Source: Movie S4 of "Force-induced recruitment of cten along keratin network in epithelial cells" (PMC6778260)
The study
The authors pull on epithelial cells in culture with a micrometer-sized glass needle and film how GFP- or tomato-tagged proteins of the tensin family, which link integrins to the actin cytoskeleton, behave under mechanical strain. The needle is placed on a neighbouring "sacrificial" cell and moved away, so strain reaches the filmed cell through cell-cell contacts; the needle does not touch the filmed cell.

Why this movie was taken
It shows actin and cten (tensin 4) together in the same cell during stretch. The cells are MDCK (dog kidney epithelial) cells, with no drug mentioned for this movie. Three panels are stacked: top, F-tractin-GFP, a marker of actin filaments; middle, tomato-cten; bottom, merge (F-tractin green, cten red). Neighbouring cells without the markers, and the needle, need not be visible. Spinning disk confocal, 40x objective, 37 °C. The printed clock, read as minutes:seconds, runs from 00:00 to 07:35 over 92 frames (about 5 s apart if evenly spaced). No scale bar is printed.

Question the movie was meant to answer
How are actin and cten each distributed before and during stretch, and to what extent do their distributions match?

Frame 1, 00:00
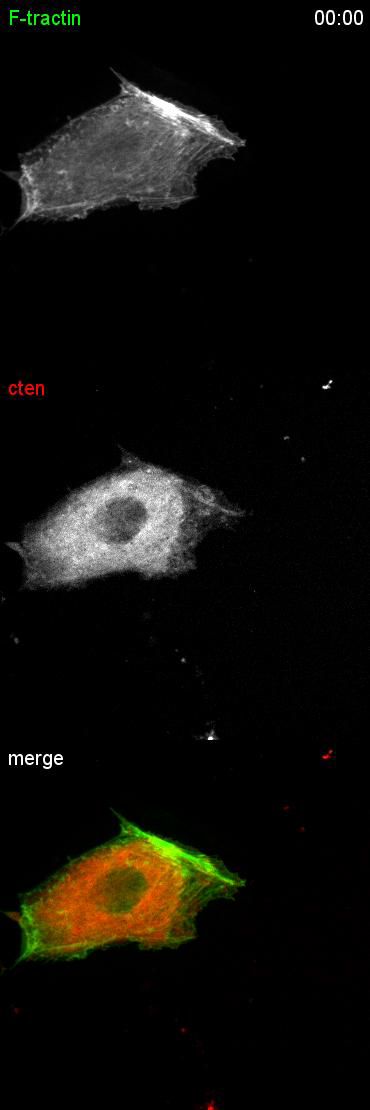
This MDCK cell is probably still unstretched, with most of its cten held in a soluble cytoplasmic pool while its actin is already built into load-bearing bundles. Epithelial cells carry tension on actomyosin cables, which are anchored to neighbours at cadherin junctions and to the substrate at integrin adhesions. Tensins bridge integrins and actin; cten, the short family member, keeps the integrin-binding C-terminal region but lacks the N-terminal actin-binding region of its larger relatives, so any match with actin under load would need explaining. The needle will pull a neighbour, so force should enter through junctions and pass along this cell's cytoskeleton.

F-tractin marks one very thick bundle along one long edge, thinner bundles along the opposite edge and at the far end, and fine, roughly parallel fibres toward the pointed corner. The straight edge bundle suggests existing tension, perhaps where an unlabelled neighbour attaches, though no neighbour is visible. Cten fills the cytoplasm around the nucleus, which largely excludes it, and forms only faint streaks near the pointed corner and along the edge. The two distributions therefore match poorly: the heaviest actin bundle is not matched by comparable cten enrichment. The diffuse pool, brightest where the cell is probably thickest, could hide weak binding to fibres.

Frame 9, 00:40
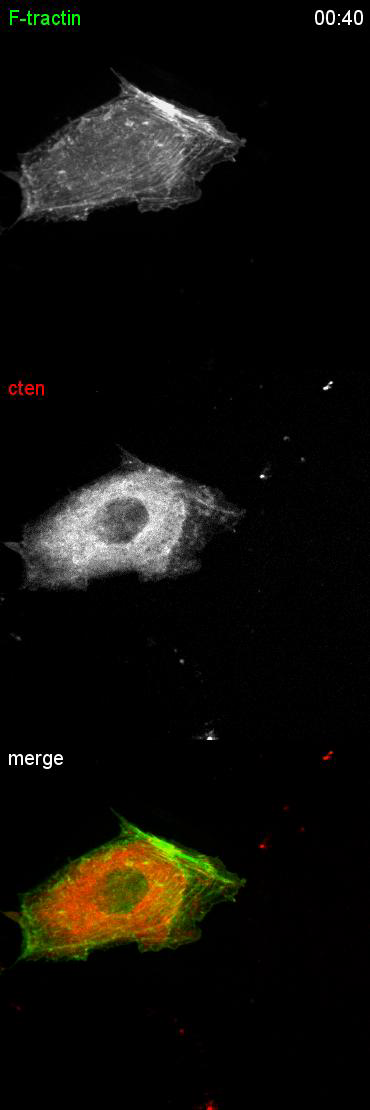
The cell has probably not yet taken up a large strain: its outline is barely longer, and its cten stays mostly soluble around the nucleus. A cten-channel speck just beyond the pointed corner moves steadily away from about 00:20, perhaps carried by the needle or an unlabelled neighbour, so pulling may be starting.

Actin is already active. The free edge between the pointed corner and the lower side pushes out thin, rounded lobes rimmed by F-tractin, as in protrusion driven by branched actin assembly. Behind it, the parallel fibres become more distinct, while the thick edge bundle looks dimmer and more clearly split into strands. Reorganisation under load could do this, but small actin spots across the cell sharpen at about 00:35, so a focus change probably contributes.

Cten forms faint streaks in the fibre-rich corner but no strong enrichment along these fibres or the edge bundle. Visible actin bundling alone is therefore not enough to concentrate it.

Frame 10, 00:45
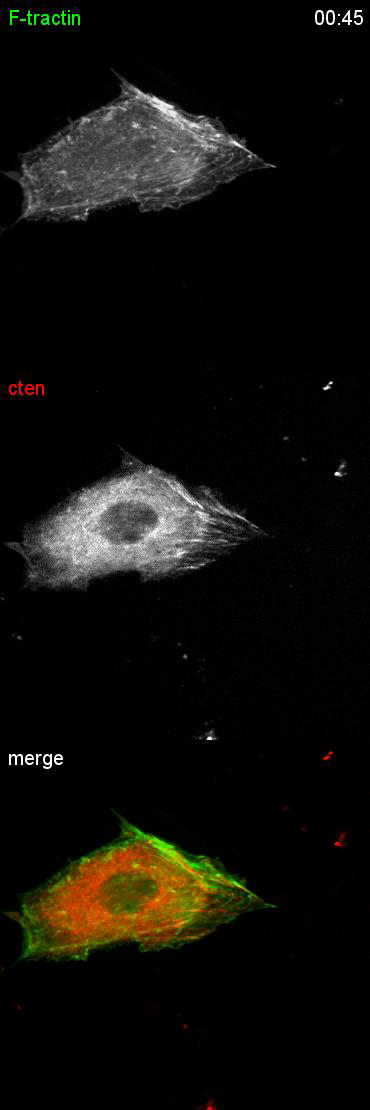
The strain now reaches this cell, and within about 5 s some of its soluble cten appears along stretched cytoskeletal strands. The far end stays anchored while the pointed corner is drawn outward, lengthening the cell by about 12%; the lobed edge below the corner straightens and the nucleus lengthens and turns toward the pull, so force is crossing the cell body. The speck beyond the corner moves the same way but more than twice as far, which fits a needle-driven pull softened by a stretching neighbour.

The actin fibres in this corner swing from oblique to converging on the tip. Cten forms bright streaks converging on the same tip, some lying along actin strands and others with no actin peak of their own. Because similar actin fibres were visible at 00:40 with little cten, extra filaments alone do not explain this, and rapid binding from the soluble pool is likely. The scaffold need not be actin: in other work, cten gathers on tension-bearing keratin fibres when epithelial cells are stretched (PMC12383349, PMC10305691), and keratin is anchored to neighbours at desmosomes (PMC7010626). Keratin is not labelled here, so this is an inference. The match with actin remains partial, and the brightest actin bundle near the upper corner carries comparatively little cten.

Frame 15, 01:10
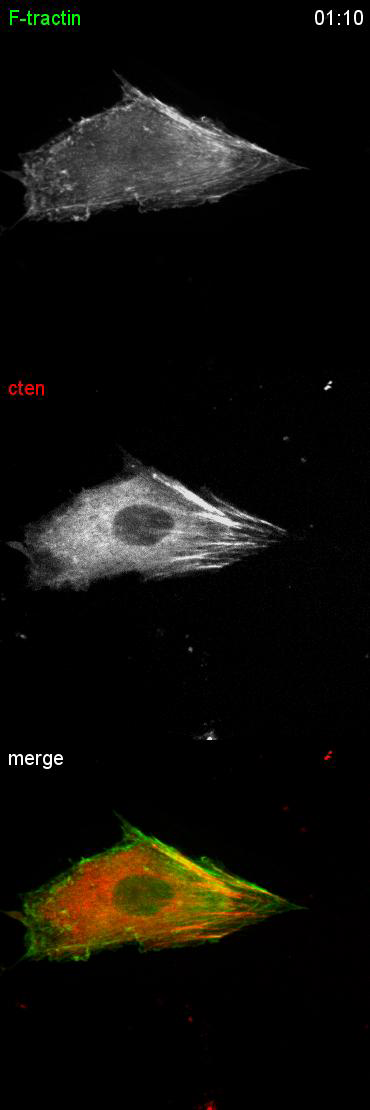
The cell is being drawn out steadily, and cten keeps accumulating on the strands that seem to take the load. The pointed corner moves further outward while the far end holds, the nucleus shifts and lengthens along the pull, and the speck beyond the corner leaves the field, consistent with continued needle movement.

The strongest response is on the long edge. Cten brightens there within the first 5 s, then builds into a thick, nearly continuous band reaching toward the upper corner, about a quarter brighter than at 00:45, while the finer streaks near the tip persist and sharpen. F-tractin along this edge instead falls by about 5%, so new actin, fibre crowding or a focus shift is unlikely to explain the rise. Recruitment from the soluble pool fits better. The pool behind the nucleus dims, but F-tractin there dims by about the same proportion, so thinning of the stretched cell could account for that part.

The match with actin stays selective: the cten band lies slightly inside the actin rim, the inner cten strands have little actin of their own, and the outermost rim and the far end's actin remain cten-poor. Those actin structures may bear less strain, or cten may be binding another loaded network such as keratin that runs beside the actin.

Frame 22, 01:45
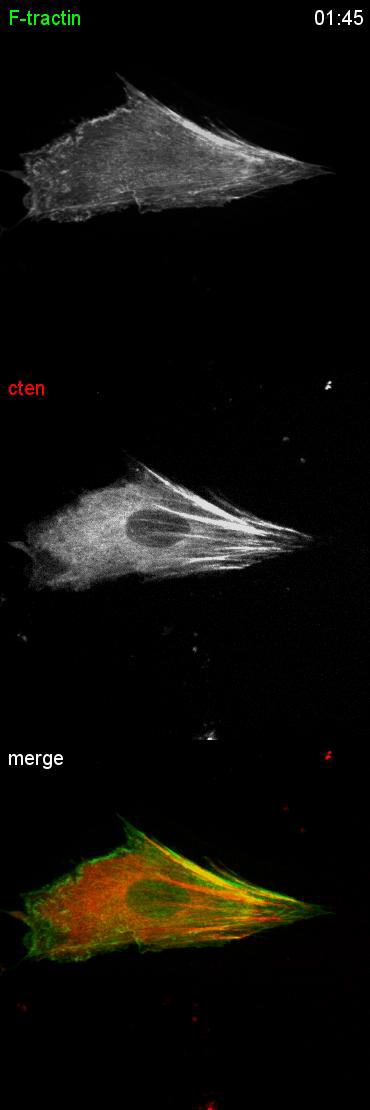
Cten recruitment now spreads from the pulled corner back into the cell body, probably as load passes along long, continuous strands. The tip is still moving outward at 01:45 while the far end holds, and the nucleus is carried along the pull and drawn into a longer ellipse. The long edge bows slightly inward, as expected for a tensed cable.

An inner cten strand lengthens rearward from about 01:15 and becomes a thick band beside the nucleus by about 01:30. The edge band reaches almost to the upper corner over the same period, and fine cten streaks cross the nuclear area, probably on filaments above or below the nucleus. This could be new binding, or cten spreading along already tensed filaments. The cytoplasmic pool behind the nucleus dims by about 15%, somewhat more than F-tractin there, which fits transfer to strands plus some thinning; the channel's total signal stays constant through this movie, so bleaching does not explain it.

F-tractin overlaps cten best along the long edge, where its own brightness hardly changes (about 3%), so the cten gain there does not depend on a matching actin gain. The inner strand is cten-rich with only modest F-tractin, while the actin-rich far end remains cten-poor. The mismatch therefore runs both ways, as expected if cten marks a strained network distinct from actin, such as keratin, rather than the amount of actin.

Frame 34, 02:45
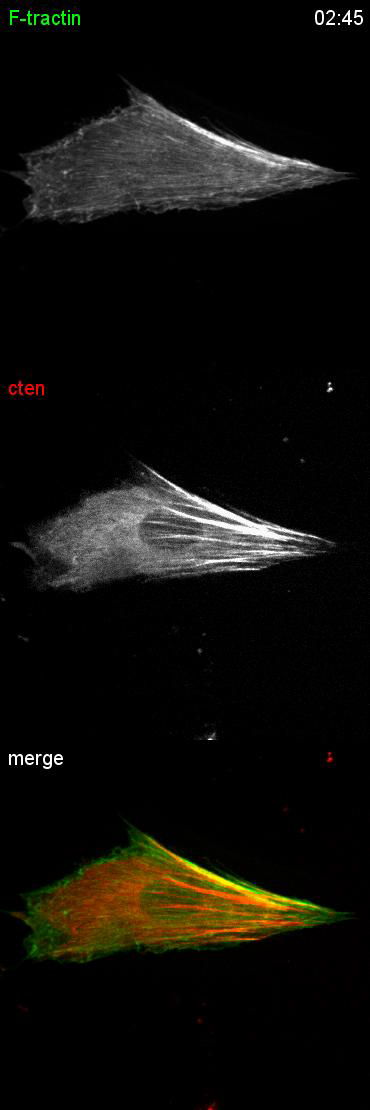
The cell lengthens more slowly now while cten consolidates on the strands it already occupies. The tip creeps outward until about 02:25 and then nearly holds; the far end stays anchored, and the nucleus is drawn further toward the tip, so strain continues to cross the cell body.

Along the long edge, F-tractin brightens by about a tenth in a single 5 s step at 01:55 and changes little afterwards. Cten on the edge brightens in the same step while actin detail in the rest of the cell softens, so a focus shift toward the edge cable explains this better than actin assembly. Reinforcement of the loaded cable by added actin therefore cannot be concluded here.

Cten consolidates more than it spreads: streaks over the nucleus and along the lower side become sharper while the soluble pool behind the nucleus falls by nearly a quarter, about twice the fractional loss of F-tractin there. Cten is thus leaving the rear relative to actin, as transfer to strands would do, though the focus shift adds to the dimming. F-tractin resolves finer lengthwise fibres through the body, but few of them coincide with the inner cten strands. Two sets of filaments seem to run nearly parallel along the pull, actin and a cten-bearing set that is probably keratin.

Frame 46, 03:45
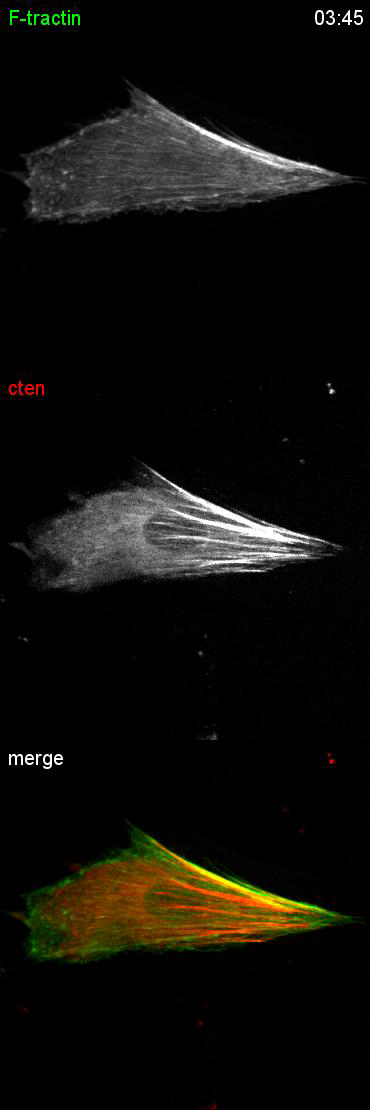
The cell has settled into a nearly steady stretched state, and cten stays on its loaded strands instead of falling back into the soluble pool. The tip creeps only slightly farther outward, by about 1–2% of the cell's length, and the nucleus follows by a similarly small amount while the far end holds. Some load is therefore still being added, or the cell is slowly yielding to it.

The same cten strands persist along the long edge, over the nucleus and along the lower side, with no major new ones. Sustained tension probably keeps their binding sites available, although individual cten molecules could still be exchanging. The edge band remains the heaviest; parts of it reach the top of the display range, which could hide a further rise. The cytoplasmic pool behind the nucleus drops by about another eighth while F-tractin there is unchanged, so a slow transfer to the strands probably continues.

F-tractin along the edge cable rises only about 3%, too little to separate slow actin reinforcement from compaction or focus. The overlap with cten there stays close toward the tip. The inner cten strands still lack equally strong actin, and the actin at the far end remains cten-poor, so the two filament patterns have not converged while the cell holds its length.

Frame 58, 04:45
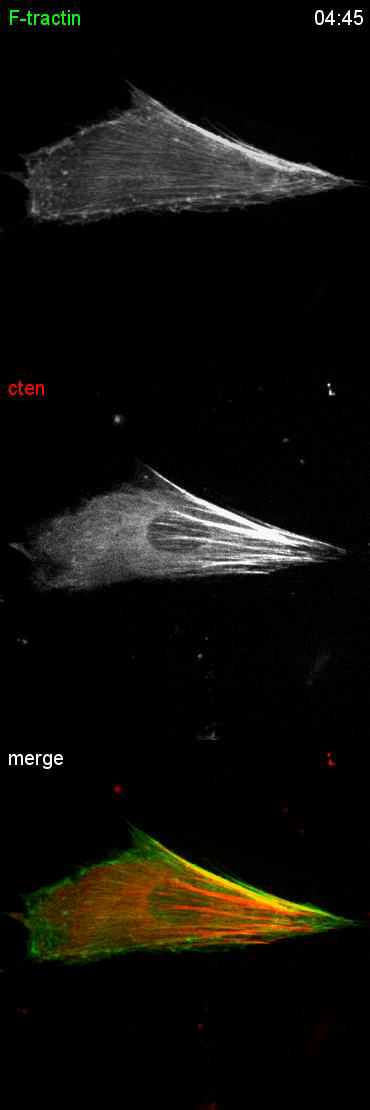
The cell now holds an almost constant stretched shape, and its cten stays on the same strands, so binding is maintained under sustained load rather than appearing only while the cell lengthens. The tip, far end and nucleus barely move. The cten strands along the long edge, over the nucleus and on the lower side all persist without obvious new ones, while the soluble pool is only slightly dimmer.

F-tractin on the edge cable is strongest early in the interval and about 6% dimmer by 04:45, while cten remains bright. The actin spots at the far end sharpen over the same period, so a slow focus drift away from the cable is the simplest explanation; actin loss or loosening of the bundle is not needed to explain it. The fine cten streaks over the nucleus soften a little as well, which fits the same drift.

The match remains selective. Fine actin fibres just outside the edge cable carry little cten, either because they bear little load or because the cten-binding filaments do not extend that far out, and the far end's actin remains cten-poor.

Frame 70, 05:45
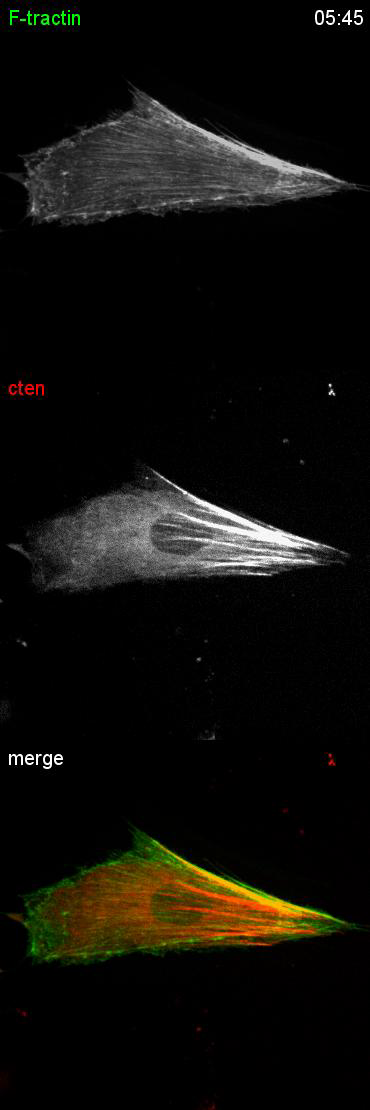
The cell holds its stretched state, and cten stays on the loaded strands. The tip and nucleus creep only slightly in the direction of pull and the far end stays put, so tension probably persists with little further lengthening. The cten strands along the long edge, beside and over the nucleus and on the lower side keep their positions, with no obvious new ones.

F-tractin along the edge cable dims by a further 9% or so, while actin spots at the far end and lengthwise fibres in the body become crisper. The focal plane is therefore probably still drifting away from the cable, and the dimming is no evidence that the cable is losing filaments. For the same reason, cten looking more dominant there cannot be read as a change in the ratio of cten to actin. The soluble cten pool falls by only about 5%, so recruitment is close to its plateau.

The crisper actin fibres give a better view of the mismatch: many run lengthwise through the body and rear without cten, while the bright inner cten strands have little extra actin along them. A cten-bearing network other than actin, probably keratin, would produce this pattern.

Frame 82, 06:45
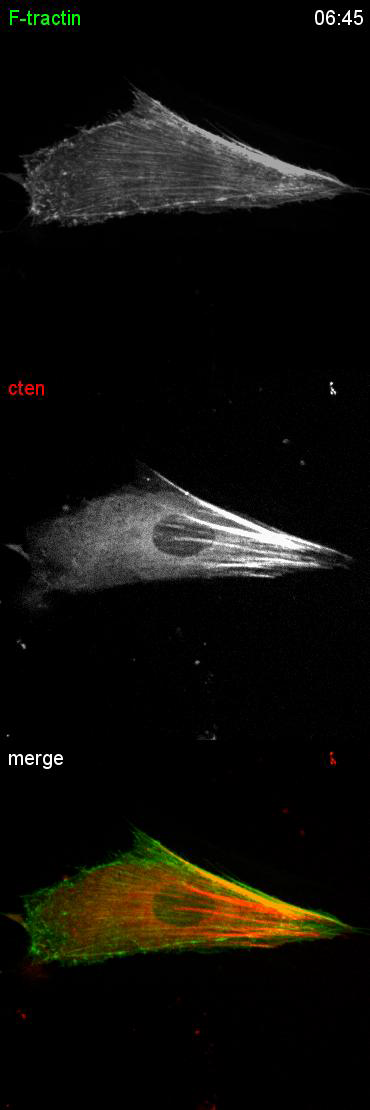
The cell stays in its stretched, nearly steady state, and cten remains bound to the loaded strands a full six minutes after strain arrived. The tip and nucleus hardly move while the far end holds, so the cell is under sustained tension and has almost stopped yielding to it. Its edge cable stays taut and slightly bowed.

Cten keeps the same strands along the long edge, the inner band and the lower side, but the finest streaks over the nucleus fade a little and the nuclear outline becomes clearer. This could mean that these thin filaments lose load or cten, but a slow focus drift into the nucleus would do the same and fits the other changes.

F-tractin along the edge cable falls by about another 10%, while the actin spots at the far end are at their sharpest so far. That combination again points to focus rather than actin disassembly. The far-end actin spots still lack matching cten, so the overlap remains selective.

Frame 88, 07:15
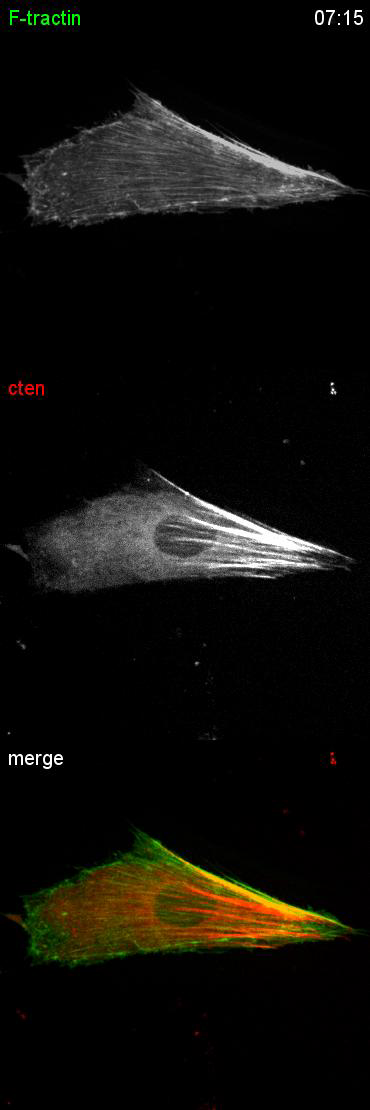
The stretched cell is now essentially static, with cten still held on its loaded strands about six and a half minutes after strain arrived. Tip, nucleus and anchored far end barely move, so tension is probably balanced by the cell's attachments at both ends. The cten strands on the long edge, inner band and lower side stay in place, and those over the nucleus also persist with little further fading.

F-tractin on the edge cable stays low until 07:10 and then brightens by about an eighth at 07:15, while the far-end actin spots soften. A step this fast, with opposite changes in two parts of the same cell, fits the focal plane moving back toward the cable better than sudden actin assembly. A blurred cten-channel patch at the far lower corner drifts in from outside and is lost against the cell by about 06:55; it has no F-tractin partner, so it is floating material rather than a protrusion of this cell.

F-tractin still overlaps cten best along the edge cable, and the far-end actin spots remain cten-poor.

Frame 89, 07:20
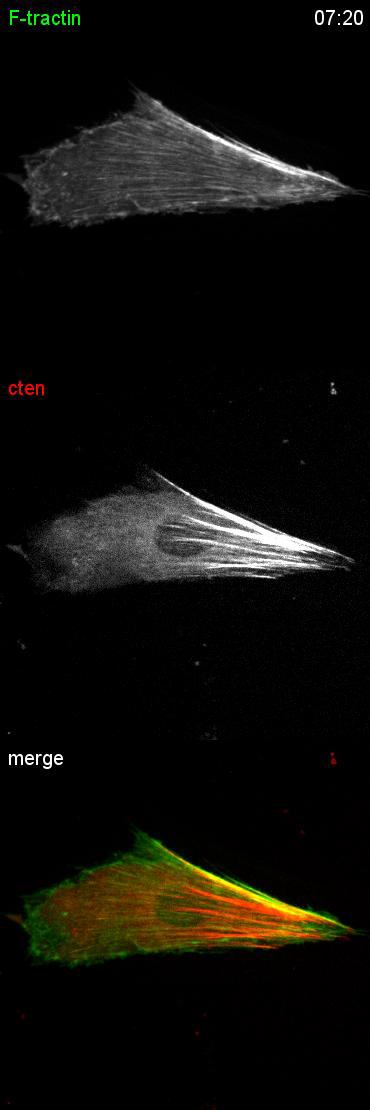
The stretched cell shows no clear biological change over these 5 s: tip, far end and nucleus keep their positions, and cten stays on the long-edge, inner and lower-side strands, so load and binding still appear balanced.

F-tractin on the edge cable brightens by about another sixth and sharpens, while actin spots at the far end fade, continuing the step that began at 07:15. The soluble cten signal also looks slightly dimmer, but cten-channel specks outside the cell dim in the same step, so a focus shift is more likely than rapid actin assembly or fresh recruitment. The cable and the cten streaks crossing the nucleus probably lie at a slightly different height from the far-end actin spots.

Within 10 s the cable regains the F-tractin brightness it had near 03:45, which agrees with the slow decline in between having been focus drift and the cable keeping most of its actin. The selective overlap is unchanged, with cten-rich inner strands carrying only modest F-tractin and the far end remaining cten-poor.

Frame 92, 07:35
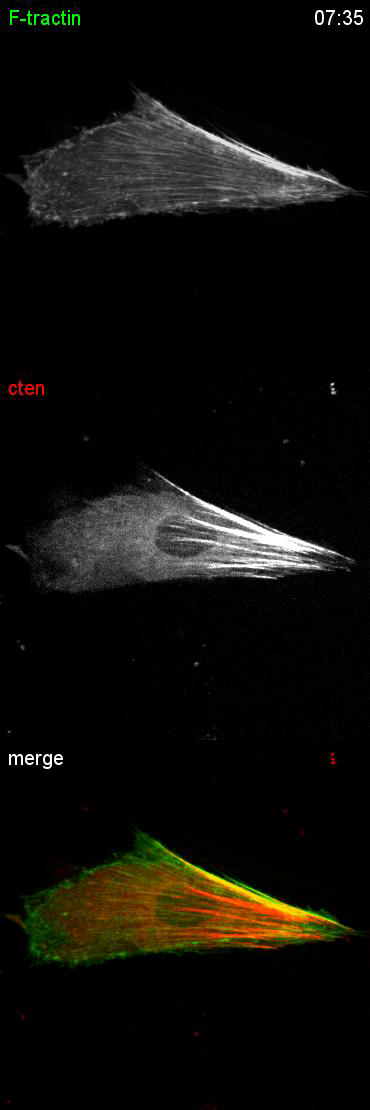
The cell ends the movie still stretched, with cten held on its loaded strands almost seven minutes after strain arrived. Tip, nucleus and far end show no clear movement, and the cten strands along the long edge, over the nucleus and on the lower side keep their places, so load and binding remain balanced. Release was not filmed, so whether cten would leave the strands when tension falls stays untested here.

F-tractin on the edge cable dims by about 5% while actin spots at the far end sharpen slightly. This partly reverses the 07:20 change and supports a focus shift rather than actin turnover.

Across the movie, cten goes from mostly soluble to strongly fibrous, overlapping actin best along the edge cable. Pixel by pixel over the whole cell, the correlation of cten with F-tractin rises from about 0.4 just before the pull to just under 0.6, but on the scale of single inner strands it stays near 0.3. The match therefore improves mainly because both signals are heavy along the loaded edge: inner strands are cten-rich with modest F-tractin, and far-end actin is cten-poor. Cten probably reports strain on a network beside actin, with keratin the best candidate from other work (PMC12383349, PMC10305691), although neither keratin nor strain on individual filaments was measured here.

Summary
Tension enters this MDCK cell at its pulled corner, presumably through a neighbour, and crosses the cell to the anchored far end. Cten moves from a soluble pool onto strands aligned with that pull. At 00:00 actin is already bundled, most heavily on the long edge, while cten is mostly cytoplasmic. The cell changes little until 00:40. At 00:45 the corner is drawn outward, lengthening the cell by about 12%, actin fibres converge on it, and cten streaks appear within about 5 s. By 01:10 cten fills a band along the long edge; by 01:45 it reaches back to the nucleus. Lengthening slows after 02:25, and from about 03:45 the cell is nearly steady, almost half as long again as at the start, with cten held on the same strands to 07:35. The pool behind the nucleus falls by more than half, more than F-tractin there, so transfer to strands adds to thinning; bleaching is not the cause, since the channel's total signal stays nearly constant. The rise of F-tractin on the edge at 01:55, its slow fall after about 04:05 and its recovery at 07:15–07:20 all go with opposite changes in far-end actin sharpness and are mostly focus shifts. The strands are probably keratin: in other work, cten accumulates on tension-bearing keratin in stretched epithelial cells (PMC12383349, PMC10305691).

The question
Before stretch (00:00–00:40), actin lies in edge bundles and fine fibres, whereas cten is largely diffuse and excluded from the nucleus, so they match poorly apart from faint shared streaks at the corner. During stretch, cten becomes fibrous and overlaps actin best along the long-edge cable, lying slightly inside it at first. Whole-cell pixel correlation rises from about 0.4 to just under 0.6, but among the inner strands it stays near 0.3: inner strands are cten-rich with modest F-tractin, while the outer rim, body fibres and far end have actin but little cten. Actin and cten therefore overlap only in part. The movie answers this for one cell; diffuse cten, focus changes and saturated cten bands limit the precision, and the channels' brightness cannot be compared as protein amounts.

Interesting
First, cten forms strands where actin has no matching peak. A companion movie marked +CD, presumably cten in a cell treated with cytochalasin D, also shows such strands during stretch, whereas tensin 1 in another companion forms no comparable strands. An actin-independent scaffold, probably keratin, fits all three. I am confident of the mismatch here, but keratin is not seen. Imaging cten with keratin, and stretching keratin-deficient cells, would test it.

Second, cten streaks end near the nucleus, although fine actin fibres continue toward the far end (03:45, 05:45). Keratin around the nucleus may take up the load along the way, or rear filaments may carry less strain. In a companion movie of cten and zyxin, the two proteins concentrate in different parts of a stretched cell, so separate networks may report different loads. The pattern is clear, its cause uncertain. Cutting single strands with a laser, with keratin and actin both labelled, could separate these.

Third, cten stays for almost seven minutes at nearly constant length, suggesting that tension or the binding sites persist. In the +CD movie, strands dim only partly when the cell shortens again, so release may be slow. I am confident in the retention, but not whether molecules are locked or exchanging. FRAP during the hold, then controlled needle release, would distinguish these.

